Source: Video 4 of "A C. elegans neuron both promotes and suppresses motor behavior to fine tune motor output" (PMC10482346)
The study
The authors use optogenetics, laser ablation, calcium imaging and genetics to test what the pair of RIM interneurons does in backward crawling (reversals), and which kinds of synaptic transmission and partner neurons are involved.

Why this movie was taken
It is an example recording of spontaneous behaviour, with no light stimulus, from a RIM::eat-4(RNAi) worm. eat-4 encodes a vesicular glutamate transporter; a transgene driven by the gcy-13 promoter knocks it down in RIM to reduce glutamate release from these neurons. Companion movies show wild type (N2), avr-14 mutant and avr-14 rescue worms. Day 1 adults were placed on plates without food and followed by an automated single-worm tracking system. Greyscale, single panel, no fluorescent marker; the worm is the dark body. The recording covers 10 min, labelled 8x speed, with a clock starting at 00:00.00 in the first frame. No scale bar is visible in the frames supplied.

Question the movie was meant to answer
How does a worm with reduced glutamate release from RIM move spontaneously, and when and how often does it reverse?

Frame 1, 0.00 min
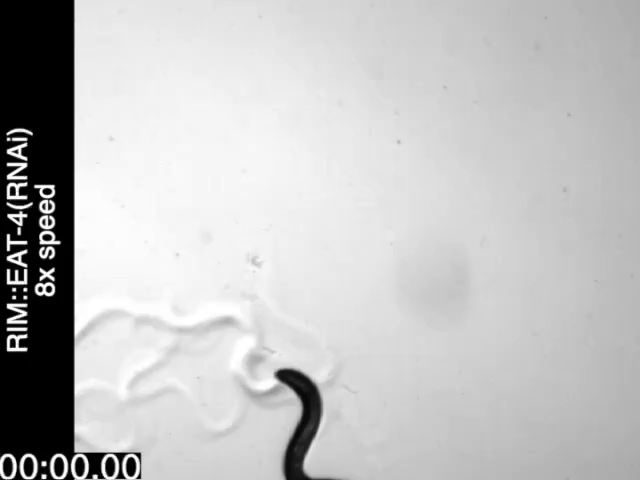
A *C. elegans* adult crawls by passing dorsoventral bends along its body, as muscles contract on one side while those opposite relax. From other work, AVB and the B-type motor neurons drive forward crawling, while AVA, AVD, AVE and the A-type motor neurons drive reversals. The two RIM interneurons sit among these command cells, coupled to AVA by gap junctions and releasing both tyramine and glutamate. Here, RNAi against eat-4 should leave RIM with less glutamate to load into vesicles, while tyramine release and electrical coupling are presumably spared. The companion avr-14 movies point to a glutamate-gated chloride channel as a candidate receiver, so RIM glutamate could inhibit its targets. With no light stimulus, the test is when, and how often, the worm's own circuits switch it into reverse. Off food, worms normally reverse and turn often at first, then disperse.

Now the worm holds a smooth bend, so its motor system is producing a normal-looking crawling posture, though part of the body lies outside the view. Curved grooves pressed into the agar beside its visible end record earlier undulating, looping travel, probably its own. That end is blunt, perhaps the head, but one still cannot establish polarity or direction of travel.

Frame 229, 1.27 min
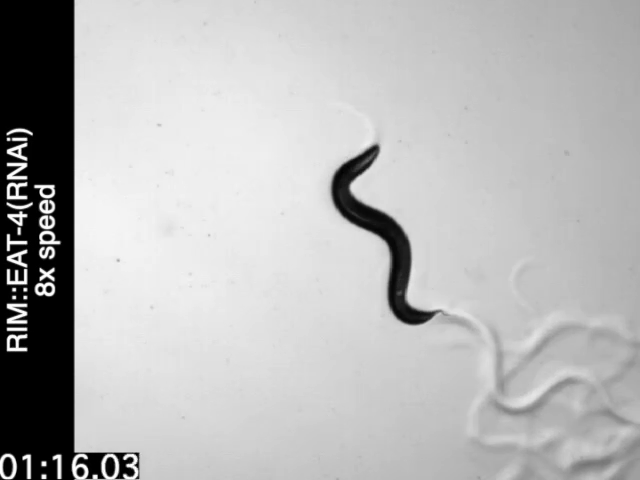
The worm's command circuit links backing to steep turning three times within the first minute, so reduced RIM glutamate has abolished neither long reversals nor their coupling to omega-like turns. It backs for the first few seconds, crawls onto clean agar, then backs again by about a third of a body length at 10-11 s and coils through a self-crossing turn at 12-15 s. A forward run follows, blunt head leading and tapered tail in its groove, with a brief backup at 27 s. Between 35 and 42 s the worm backs about two body lengths, leaving a long empty groove, and turns through a second coil by 47 s. A half-body-length reversal at 52-55 s leads into a third coil, and by 62 s it is crawling out again. At 76 s an empty groove ahead of the head marks another retreat of about a quarter of a body length.

AVA and the A-type motor neurons probably sustain the backing, with SMD and RIV shaping the turns. This fits early off-food search, and other work in which removing RIM glutamate shortened reversals but left their coupling to omega turns normal (PMC8570696). RIM tyramine may carry that coupling.

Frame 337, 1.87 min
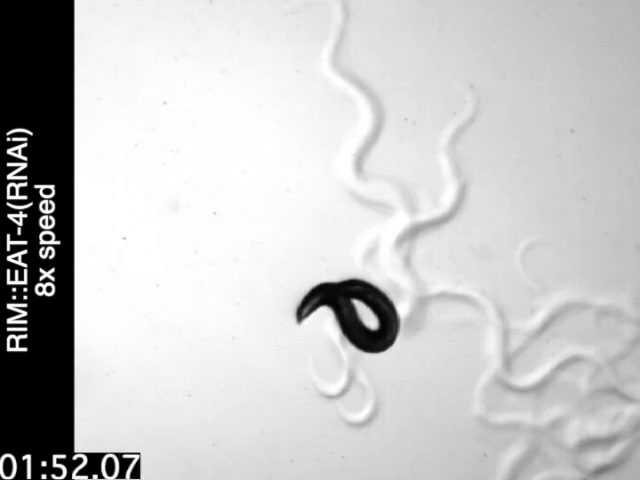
The worm's circuits drive two long backward runs within 36 s, and the second leads into a steep turn. By 82 s it has crawled forward with its tail trailing in its groove. At 88 and 94 s the tail leads onto clean agar while a lengthening groove lies ahead of the head, so it has backed more than a body length. By 100 s forward crawling has resumed on a new heading, without an omega in the sampled moments. At 106 s groove again lies ahead of the head, and by 112 s the body is coiled, probably with the head sweeping past the tail. The second empty tail loop shows how far it had backed.

AVA and the A-type motor neurons thus probably sustain backing, not merely start it, despite reduced RIM glutamate. In other work RIM tyramine prolongs reversals and helps couple them to omega turns; that signal may persist here. Residual glutamate is also possible.

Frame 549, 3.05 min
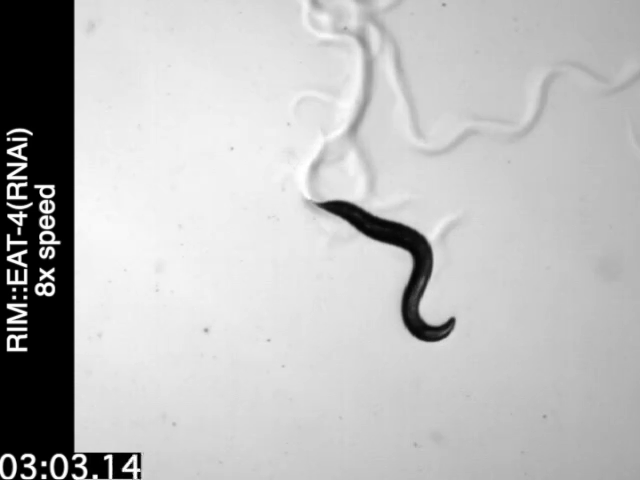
The worm's circuits pass from one sustained forward run into a bout of rapid switching that includes another long reversal and turn. After the coil it crawls about two body lengths by 125 s, tail in a single smooth groove, so the omega-like turn ended in organised forward drive, probably from AVB and the B-type motor neurons. Backing returns at 131-132 and 134-136 s, the second covering about half a body length and leaving the tail on clean agar.

After another forward push, the worm backs more than a body length between 148 and 153 s. Its head then curls into a coil and leads away past the tail by 160 s, so head and tail exchange places through an omega-like turn. A retreat of a third of a body length at 162-163 s redirects the head, and forward crawling carries the worm on to 183 s, broken only by a small backup at 179 s that leaves a side branch.

Low RIM glutamate thus still permits long backing coupled to a turn. In other work loss of RIM glutamate makes reversals more frequent and shorter on average (PMC8570696), which fits the many brief backups here, but early off-food search could also produce such a bout.

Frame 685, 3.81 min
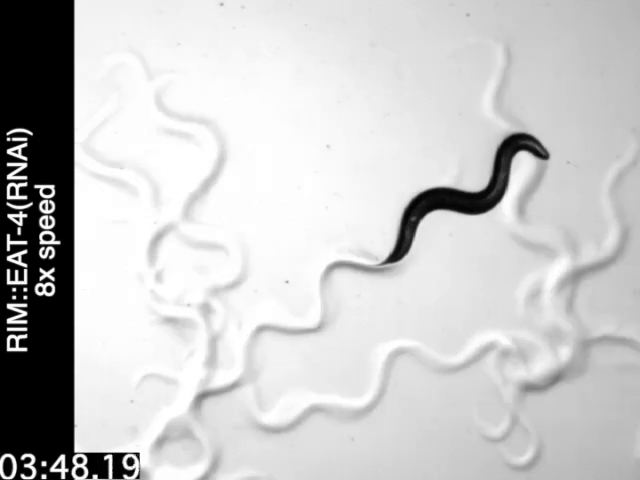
The worm's circuits chain two more turns before settling into forward crawling. At 185-188 s the head curls round to touch and pass the hind body, and the worm crawls off almost opposite its former heading, the tail following a tight hairpin; only a slight backup of about a tenth of a body length comes just before it. At 192-195 s it backs more than half a body length, leaving a groove ahead of the head and a new side branch behind the tail, then regains that ground. Backing again at 203-205 s covers about half a body length and leads into a second coil at 206-210 s, from which the head emerges on a new heading.

The worm then covers more than two body lengths by 228 s, crossing old tracks, with two brief withdrawals near 221 and 224 s that leave a faint mark where the head had been.

AVA-driven backing is now shorter than the earlier runs of one to two body lengths, yet it still couples to a deep turn, probably through SMD and RIV. Weaker RIM glutamate could shorten the backward state, since in other work that transmitter lengthens reversals (PMC8570696), but varied reversal length is also normal off food.

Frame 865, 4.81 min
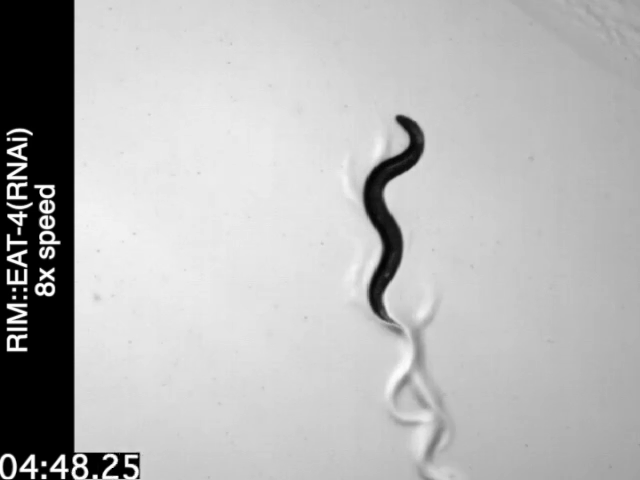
The worm's forward program keeps winning back control after repeated short backups, so it makes progress with little change of heading. It leaves most of its old tracks for cleaner agar at about half a body length per 10 s, slower than its earlier runs because about eight backups interrupt one minute of crawling. Most cover a tenth to a third of a body length, near 230, 242, 255, 257, 264, 270 and 285 s, and leave short groove stubs beside the head. The deepest, at 275-279 s, covers about half a body length: groove lies ahead of the head and the curled tail rests off the track. By 288 s the worm has resumed forward on a neighbouring path, leaving a loop behind the tail.

No omega turn is seen. In other work short reversals often end without one, and RIM glutamate and tyramine both prolong backing (PMC8570696). Weak RIM glutamate could thus let AVA's backward state collapse early, leaving AVB to restore forward drive. The earlier long reversals show this is not absolute, and a change in foraging state could also explain the steadier heading.

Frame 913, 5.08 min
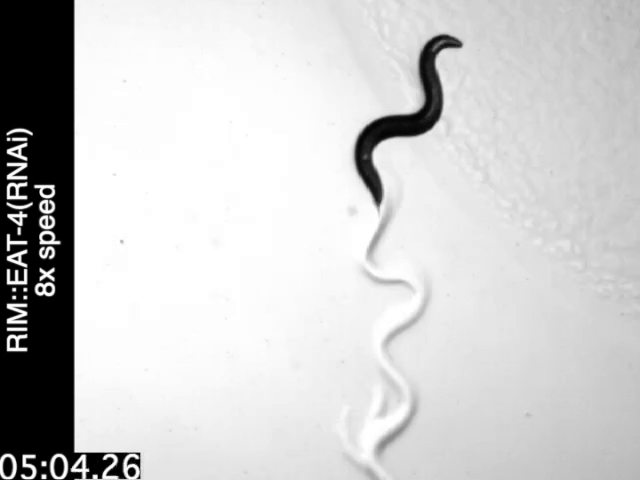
The worm's forward drive, probably from AVB and the B-type motor neurons, now dominates, carrying it about two body lengths along its path in 16 s with one brief reversal. It advances fastest between 293 and 296 s, at about a quarter of a body length per second. At 298 s, as its head reaches the edge of rougher agar, both ends withdraw by about a sixth of a body length: the head leaves an empty groove ahead of it and the tail slides back along its own track. Movement through the whole body makes this propagated backing rather than a head sweep, so AVA and the A-type motor neurons probably engaged for about a second. By 299 s the head points elsewhere, forward travel resumes by 300-302 s, and by 304 s the front half lies across the border.

The head's sensory neurons may have detected a change in texture, moisture or chemistry. That need not reflect low RIM glutamate, since the nature of the border is unknown and similar short backups occurred on plain agar just before. The straighter run is brief and does not by itself show a switch to dispersal.

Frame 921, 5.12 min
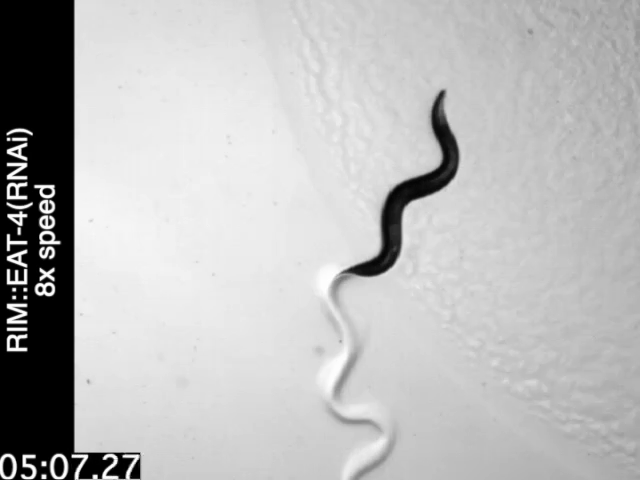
The worm's forward program holds as it crosses the border: the earlier hesitation has not grown into a reversal, and most of the body is now on the rougher agar. It advances about a third of a body length in 3 s, clearly faster than the stop-and-start bout before 288 s. Its tail slides along the groove laid down by the body and no groove appears ahead of the head, so it shows no backing. The head swings to one side, then the other, and straightens again, while the bends behind stay nearly fixed on the agar as the body threads through them. That is the pattern expected when B-type motor neurons, with AVB support, pass each head bend tailward.

Ongoing AVA activity is therefore probably low. RIM, with its glutamate reduced, is not needed at full strength for this coordination, but 3 s is too short to judge reversal rate.

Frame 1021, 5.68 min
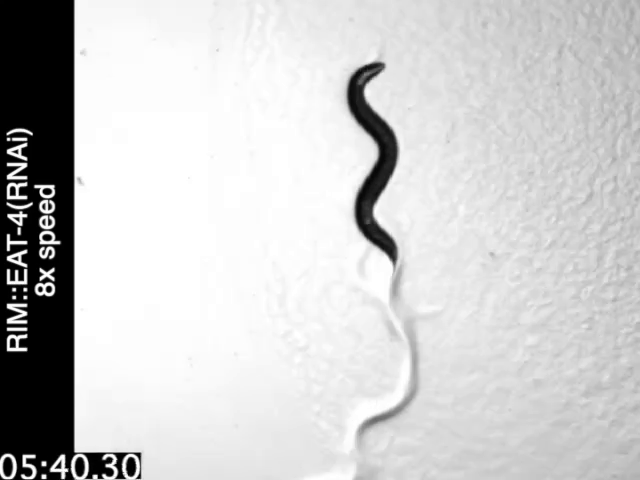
The worm's forward program persists on the rougher agar but is now slow and interrupted, covering only a little over one body length in 33 s, much slower than during the border crossing. It advances until 314 s, then backs about a third of a body length between 315 and 317 s: an empty groove lies ahead of the head while the tail pushes back down its own track and off it. AVA and the A-type motor neurons therefore probably drove a true reversal, which collapsed within about 3 s. Forward travel resumes with small slips near 319, 327 and 339 s and is quickest around 331 and 338 s. The nearly straight midbody of 318 s gives way to regular waves, as B-type motor neurons again pass bends tailward.

No long reversal or omega turn appears. Low RIM glutamate could let backing end early, but the texture may also be slowing the worm through mechanosensory neurons. Wild-type worms slow on bacteria through dopamine, yet this plate reportedly carries no food.

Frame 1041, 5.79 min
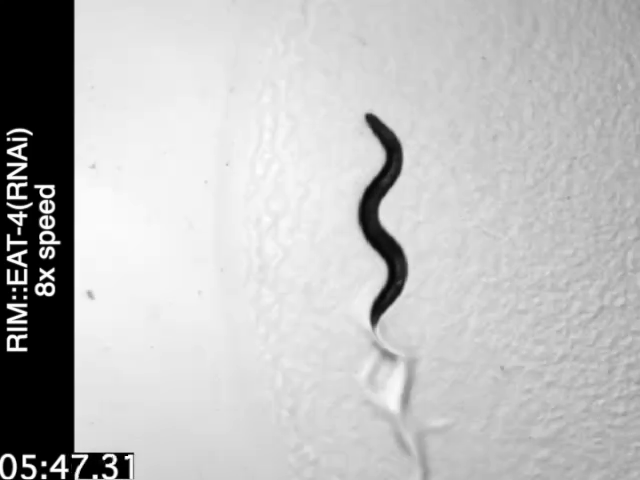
The worm's forward program slows, gives way to a very short reversal and recovers within about 3 s. Forward crawling is fastest until 341 s and has nearly stalled by 343 s. By 344 s the head has withdrawn about a sixth of a body length, leaving empty groove ahead of it, while the tail tip has pushed out beside its old track. Movement at both ends makes this propagated backing rather than a head sweep, so AVA and the A-type motor neurons probably engaged briefly. By 346 s the worm has regained the lost ground; its head then bends the other way and extends the forward run by 347 s, with little change of heading and no omega turn.

This is about half as deep as the reversal near 316 s. Reduced RIM glutamate evidently still permits reversal initiation here. It might shorten backing, but persistent forward drive, rough agar or normal variation could also end it early.

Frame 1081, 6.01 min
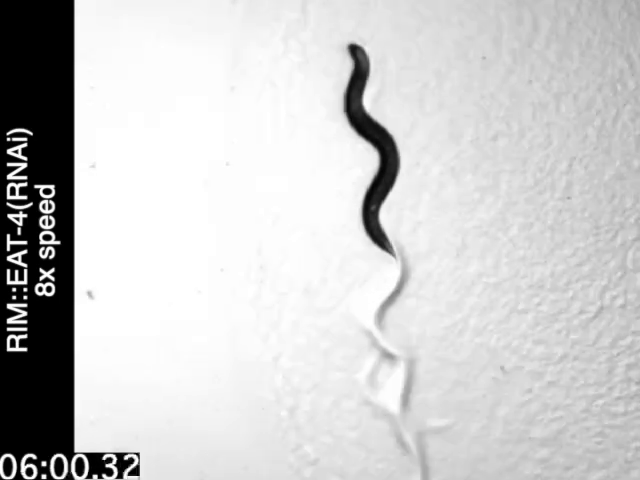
The worm's circuits trigger a second very short reversal within about 7 s of the last, so forward drive is again being interrupted without being replaced. It advances until 349 s; by 351 s the head has drawn back and curled steeply to one side, leaving empty groove ahead, while the tail has slid back roughly a tenth of a body length. Both ends moved, so AVA and the A-type motor neurons probably engaged briefly. By 353 s the head extends on a path just beside the abandoned stub: head motor neurons such as SMD may have redirected it, but only slightly and without an omega turn. The worm nearly stalls between 356 and 358 s, then surges forward by 360 s, netting only about a quarter of a body length in 13 s.

Reversal initiation is therefore not rare here, while sustained backing is. Weak RIM glutamate might leave AVA activation unstable, but repeated sensory input from the rough agar, or ordinary variation, could produce the same stuttering.

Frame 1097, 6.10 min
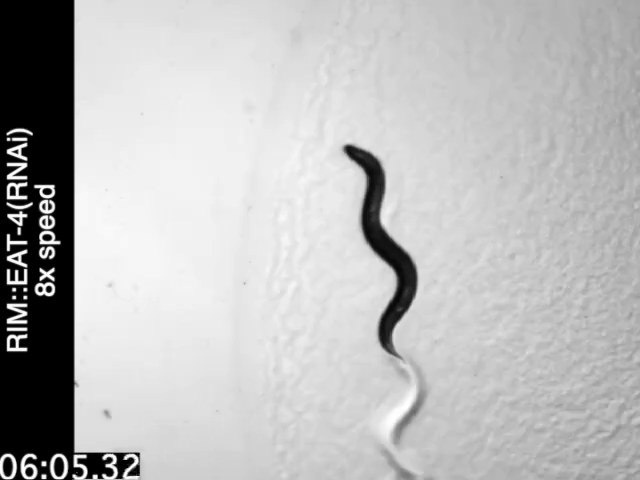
The worm's circuits launch a third very short reversal in about 20 s, and again forward drive wins back control almost at once. It advances until 362 s, roughly a twelfth of a body length per second. By 363 s only the head gains ground while the tail has stalled, and by 364 s both ends have slid back about a tenth of a body length, with empty groove ahead of the head and the tail tip pushed back towards its old track. This is propagated backing, so AVA and the A-type motor neurons probably engaged. By 365 s the head has retaken its abandoned groove with almost no change of heading, so this reversal did not serve as a turn.

The repetition strengthens the view that backing starts readily here but collapses early. Weaker RIM glutamate signalling might fail to stabilise the backward state, while RIM tyramine and AVA coupling are presumably intact. Rough agar may add to the effect but is not required, since the worm made similar brief backups on plain agar between about 229 and 286 s.

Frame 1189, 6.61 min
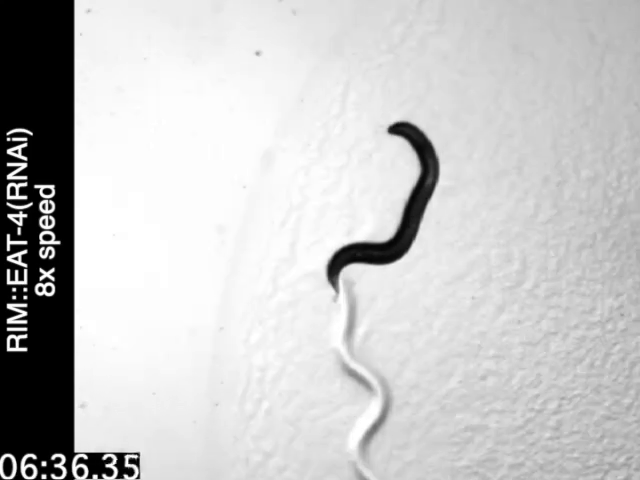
The worm's forward program stalls, slips back several times by small amounts, then recovers by steering, so here a heading change comes without a sustained reversal. It advances until 370 s, then makes almost no net progress for about 11 s. At 371-374 s the whole body slides back about a tenth of a body length, leaving a small groove ahead of the head while the tail tip pushes down its track, so AVA probably engaged weakly. The head then bends and deepens into a hook; the head motor neurons, probably SMD and RMD, keep the front bending while propulsion behind is weak. By 386 s the worm has moved about a third of a body length along this new course. The steep bend has become a sideways step in its track, as B-type motor neurons presumably pass it tailward, so it is not an omega turn.

A further slip at 388 s leaves a mark at the head, and at 395-396 s the worm slows, curls its head the opposite way and begins to slide back, its tail just outside its groove. Such partial withdrawals could reflect weak RIM glutamate signalling, the agar or normal variation; none can be singled out.

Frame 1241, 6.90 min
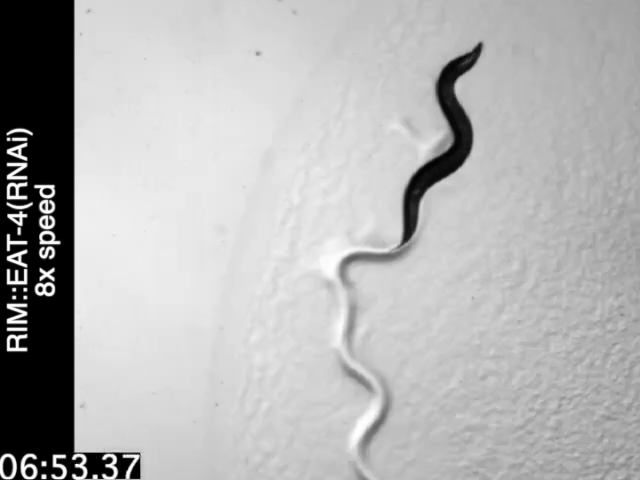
The worm's circuits break a recovering forward run with a deeper reversal, then restore forward drive within about 6 s. At 399 s the head has swept from its hook to the other side while the tail has hardly moved, so the head motor neurons steer before propulsion resumes. By 402 s the body has advanced. By 405 s the head has withdrawn about a third of a body length, leaving a curved empty groove ahead, and the tail has pushed past its old track onto fresh agar. Both ends moved, so AVA and the A-type motor neurons probably propagated backing. The head has regained most of its groove by 408 s, then leaves it on a slightly different course, without an omega turn, and slows by 413 s, after another slip of about a tenth of a body length at 411 s.

This backup matches the one at 316 s and exceeds the three between 344 and 364 s, so backing on this agar does not always collapse after a tenth or sixth of a body length. RIM tyramine or AVA coupling may support such runs, but variable reversal length is also normal in wild type.

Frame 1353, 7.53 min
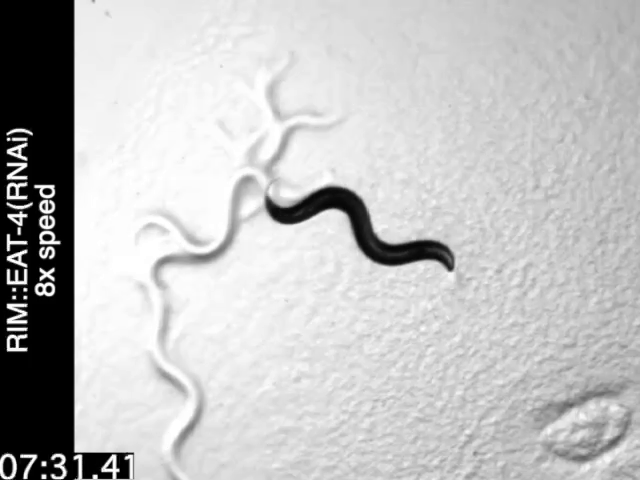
The worm's circuits chain five reversals over about 28 s into a change of course, then drive a fast run that is itself cut short. Backups at 414 and 417-419 s leave empty stubs, and the head tries a side branch. At 424-427 s the worm retreats from that branch while the tail hooks onto fresh agar, and the next forward push, by 432 s, bends sharply away from the old heading. It backs again at 433-435 s and the head curls to touch the body at 437-438 s. AVA and the A-type motor neurons probably drove each backup, of about a sixth to two fifths of a body length, and SMD and RIV perhaps the curl.

The coil does not become a full omega turn: the head unwinds and the body backs once more until 441 s. Forward drive then carries the worm about a body length by 446 s, roughly at right angles to its original course, before both ends pull back by about a quarter of a body length at 450-451 s.

Reversal and deep bending thus still couple here. In other work this coupling depends on RIM tyramine and not on RIM glutamate (PMC8570696). Low RIM glutamate might favour repeated short backing, but normal variation could too.

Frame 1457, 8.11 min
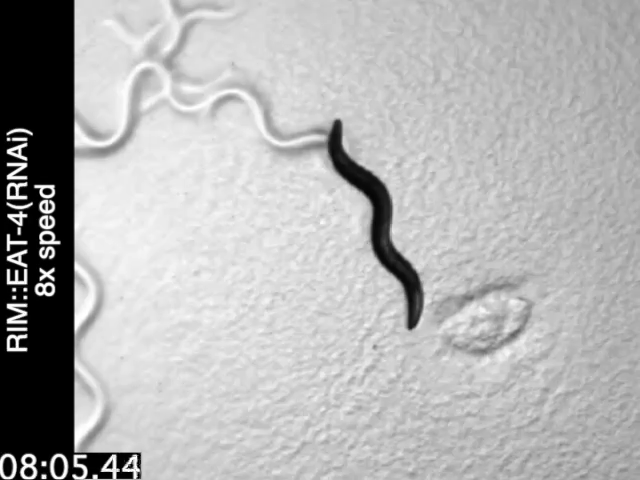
The worm's head-bending circuit twice curls the front of the body into a tight coil, and each time the coil unwinds without completing an omega turn. Each coil comes just after a brief backup: about a sixth of a body length at 453-454 s and again at 459 s before the first, which closes at 461-463 s, and the same amount at 470-471 s before the second, to the same side, at 474-475 s. As each coil opens, the tail is pushed back off or along its track, at 464 and 476 s, so renewed backing helps to undo it before forward drive resumes. SMD and RIV, which shape steep turns in other work, probably drive the bends. The worm gains a little under one body length in 34 s and veers by roughly 45 degrees toward the coiled side.

Deep bending therefore needs no long reversal here, although a short AVA-driven one may help trigger it. RIM also contacts head motor neurons and neck muscles, so reduced glutamate could loosen control of bending, but normal search or rough agar could do the same.

By 485 s the head has drawn back from the nearby raised object and the tail tip sits off its groove, because another reversal has begun.

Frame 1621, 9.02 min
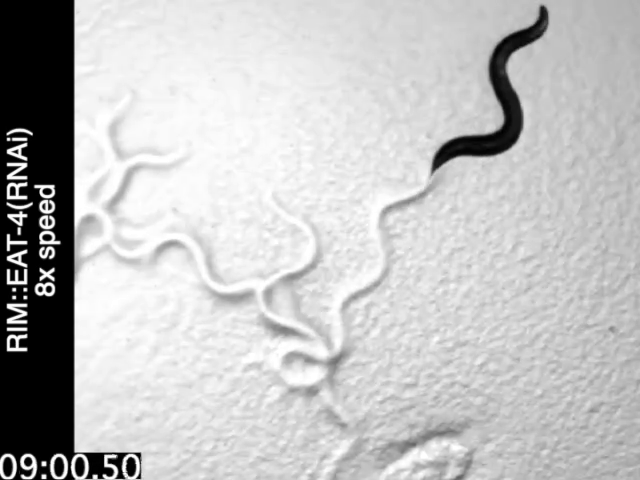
The worm's circuits alternate backing and forward pushes for nearly 40 s before a deep turn releases a fast run. It backs about a quarter of a body length at 485-487 s, withdrawing from the raised object, and regains that ground by 491 s. Four more backups of about 0.3 body length follow, near 494, 498, 507 and 514 s, each ended by a small forward recovery, so the head leaves a branched groove. The deepest, at 520-523 s, moves the worm half a body length and pushes the tail onto fresh agar. AVA and the A-type motor neurons probably drive each bout.

Forward drive then regains half a body length at 525-526 s. Only after this push does the head hook sharply, at 528 s, and the body loop across itself by 529-531 s, so the omega-like turn, perhaps using SMD and RIV, does not follow directly from backing. The worm then covers nearly two body lengths in 9 s on a sharply different heading.

Backing is thus started repeatedly but rarely held, as expected if weak RIM glutamate shortens the backward state; the raised object, the rough agar or normal variation could also keep triggering it. The turn and fast forward run remain intact.

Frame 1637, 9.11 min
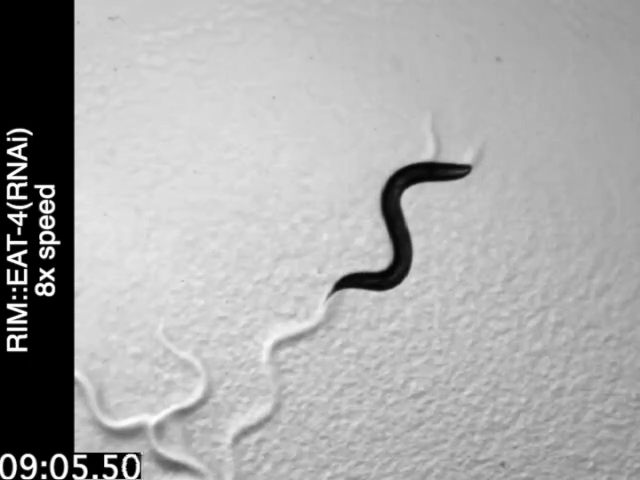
The worm's fast forward run breaks into two short reversals within about 5 s, so AVA's backward program is being triggered repeatedly but not held. The worm gains only about a tenth of a body length by 541.5 s. One second later its head has withdrawn by about a fifth to a quarter of its length, leaving an empty groove, while its tail has pushed onto fresh agar, so the backing ran through the whole body. The hooked head shows head motor neurons, probably SMD, bending the front during the backup. Forward drive then sends the head onto a side branch until 544.5 s, before both ends slip back by roughly a tenth of a body length.

The first backup therefore helped redirect the head, without an omega turn. The head is now on smoother-looking agar, so roughness beneath it is not required for stuttering, although the texture change could be a trigger. Weak RIM glutamate might make the backward state unstable; post-turn search remains equally possible.

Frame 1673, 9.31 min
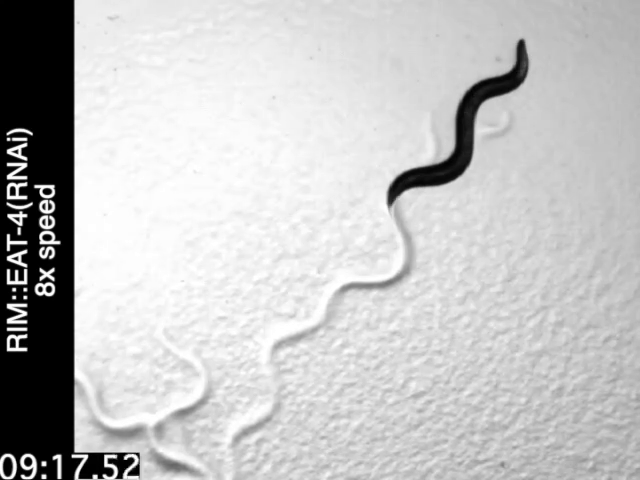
The worm's backward program briefly outlasts its last trigger, then fires once more before forward drive recovers. By 547.5 s both ends have slipped back slightly further, so the second backup lasted a little longer than it first appeared. Forward crawling then gains about a quarter of a body length by 549.5 s. At 551.5 s the head has withdrawn from a hooked groove and the tail has slid back about an eighth of a body length, so AVA and the A-type motor neurons probably propagated another reversal.

The head swings away from that groove, probably through SMD and RMD, and forward drive carries the worm about a third of a body length in 2 s. It then slows, keeping nearly the same overall heading and making no omega turn.

This third short reversal since the fast run supports a backward state that starts easily but is poorly held. The front half was on smoother agar, further weakening the texture explanation. Low RIM glutamate fits, but normal post-turn search is not excluded.

